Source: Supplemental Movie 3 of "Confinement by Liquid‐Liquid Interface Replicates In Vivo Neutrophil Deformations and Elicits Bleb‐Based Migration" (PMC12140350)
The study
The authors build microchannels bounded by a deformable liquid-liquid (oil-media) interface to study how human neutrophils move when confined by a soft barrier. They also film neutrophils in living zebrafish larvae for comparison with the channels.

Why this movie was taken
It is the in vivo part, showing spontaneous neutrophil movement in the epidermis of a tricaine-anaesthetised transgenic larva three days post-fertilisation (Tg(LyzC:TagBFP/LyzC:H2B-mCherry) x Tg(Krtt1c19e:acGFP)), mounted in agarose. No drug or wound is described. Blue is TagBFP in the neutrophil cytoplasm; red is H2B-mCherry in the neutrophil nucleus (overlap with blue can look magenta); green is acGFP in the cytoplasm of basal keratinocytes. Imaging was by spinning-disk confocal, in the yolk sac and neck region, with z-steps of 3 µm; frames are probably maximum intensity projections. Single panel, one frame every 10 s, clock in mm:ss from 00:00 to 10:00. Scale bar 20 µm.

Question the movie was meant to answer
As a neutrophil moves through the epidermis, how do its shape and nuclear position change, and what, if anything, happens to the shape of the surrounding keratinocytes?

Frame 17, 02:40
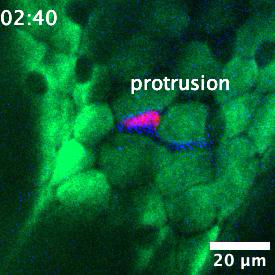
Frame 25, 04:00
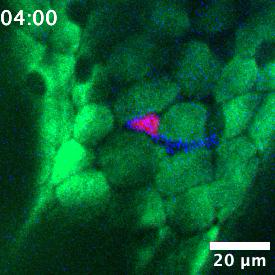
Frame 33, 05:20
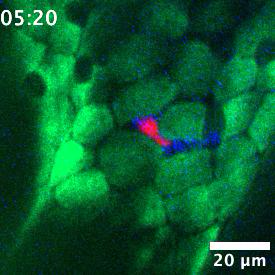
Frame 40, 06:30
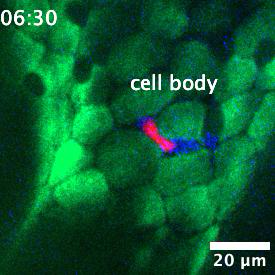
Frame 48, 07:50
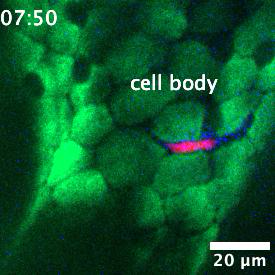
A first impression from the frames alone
The neutrophil passes an apparently open gap and pushes into a nearly closed seam instead. The frames show the process reaching a gap about 5 µm or more wide at about 02:20, pooling TagBFP there for about four minutes, then extending from 06:40 into a seam that was barely visible. TagBFP spreads little along the gap or its narrow continuation on the other side, and only one clear exit process forms. A search for the path of least resistance would predict the gap. Inference: the gap may not be free space (a dim or unlabelled cell, or a different depth), or persistent polarity, guidance cues or contact with keratinocyte surfaces may outweigh width.

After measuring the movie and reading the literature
White blood cell skips wide dark gap once
In one crossing by one cell, a neutrophil in living fish skin passes a broad dark strip between skin cells and opens a nearly closed seam straight ahead; whether the strip is really empty, and why the cell chose as it did, cannot be told from this film.

What cannot be tested comes first: there is no membrane or fluid label, no depth information and no second crossing, so neither the emptiness of the gap nor the reason for the choice can be settled. What follows is one cell at one crossing.

That crossing is real. The neutrophil's process follows the seam under the rounded keratinocyte and meets a dark strip at 02:10. It waits about four and a half minutes while TagBFP gathers, then enters a seam on the far side at 06:40-06:50. The strip is 5-7 µm wide above the crossing; the chosen seam was barely resolved until the cell opened it to nearly 4 µm. TagBFP bulges into the strip's mouth but does not run along it.

Whether the strip is open is the weak step. acGFP marks only basal keratinocyte cytoplasm. The middle of the strip reads 58-70, against 26-37 where the neutrophil fills space, and occupied seams narrower than the strip reach 37-38 between bright neighbours. Green at the mouth falls 31% on entry and returns on exit. Against this, the unoccupied middle also falls 12%, general fading accounts for 6-7%, the strip's top corner is as dark as filled space, and a projection with 3 µm steps can show tissue above or below a true gap. I favour a partly filled or otherwise unavailable strip, at about 60%.

The exit is also the straighter route, turning about 20° rather than 80-95°. A later preprint including members of the same group reports that neutrophils in this epidermis take the path needing less reorientation. But the same cell met three forks. It took the smaller turn at two of three, the second and third; at the first it withdrew an arm that looked both straighter and more open. It took the more open-looking seam at one of three. Straightness is therefore a candidate cause, not a demonstrated one. In channels, HL60 cells chose the wider branch only about 63% of the time, so one choice against width is not surprising.

Figure 5B of the source paper matches this cell and shows the strip unlabelled; it is used to measure the lower seam. The text passages and supplement searches found no remark on route choice. The two other movies I opened have no tissue junctions.

In sum: a sound observation, an undecided interpretation, and at most one further example of a reported kind of choice.

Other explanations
(a) Gap is open fluid at the cell's depth and polarity or commitment of the front outranks width: about 25%. For: dark top corner, straight exit, and the lens grey could be tissue above or below. Against: grey lens and 31% fall on entry. 
(b) Gap at another depth: counted within the 60% above. Against a wholly different depth: neutrophil and gap mouth exclude green at the same place. 
(c) Chemical cue, or adhesion to E-cadherin favouring tight seams, as main cause of the choice: about 15%. For: choosing the less open seam at forks 1 and 2 fits; the preprint reports traction through epithelial E-cadherin. Against: no cue or adhesion label here; fork 3 took the darker seam. 
(d) Codec bleed, drift or fading making the event: under 3%; G-B fine-scale correlation 0.008, drift under 1 µm.

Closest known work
Nearest: PMC12889812 (opened; Horn, Beebe, Huttenlocher and colleagues, 2026 preprint). Same: zebrafish epidermis at 3 dpf, same reporters, slow decision then rapid passage, path of less reorientation. Differs: it describes tissue devoid of clear differences in hydraulic resistance; here a wide dark alternative is present. Its Extended Data Fig. 2 was not seen. Left as new: one example with that alternative, and one fork (fork 1) that seems to break the rule.
PMC10150694 (opened): HL60 cells took the initially wider branch about 63% of the time and commit late; in vitro.
PMC12307229 (opened): leukocytes in dense surroundings dilate a path with the nucleus behind; restates the larger-pore rule.
PMC12757058 (opened): branched macrophages among zebrafish basal keratinocytes, branching against polarity.
PMC7220926 (abstract in search only): neutrophils alternate at capillary forks.
PMC7217284 (tried, not in the open collection): Renkawitz 2019, known here only as cited by others.

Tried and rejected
Thresholding to outline the gap and ovals found mostly image edges. Cytoplasm-mask green levels were contaminated by background. Boxes and widths overlapping the on-screen label were dropped. Similarity of the lens to oval dark holes (50-60 in early frames) is no proof of a cell, since what the ovals are is unknown; ionocytes were considered and are untestable. Straightness as a full explanation was narrowed after fork 1. The lower branch of fork 3 traces noisily, so its 76° is approximate.

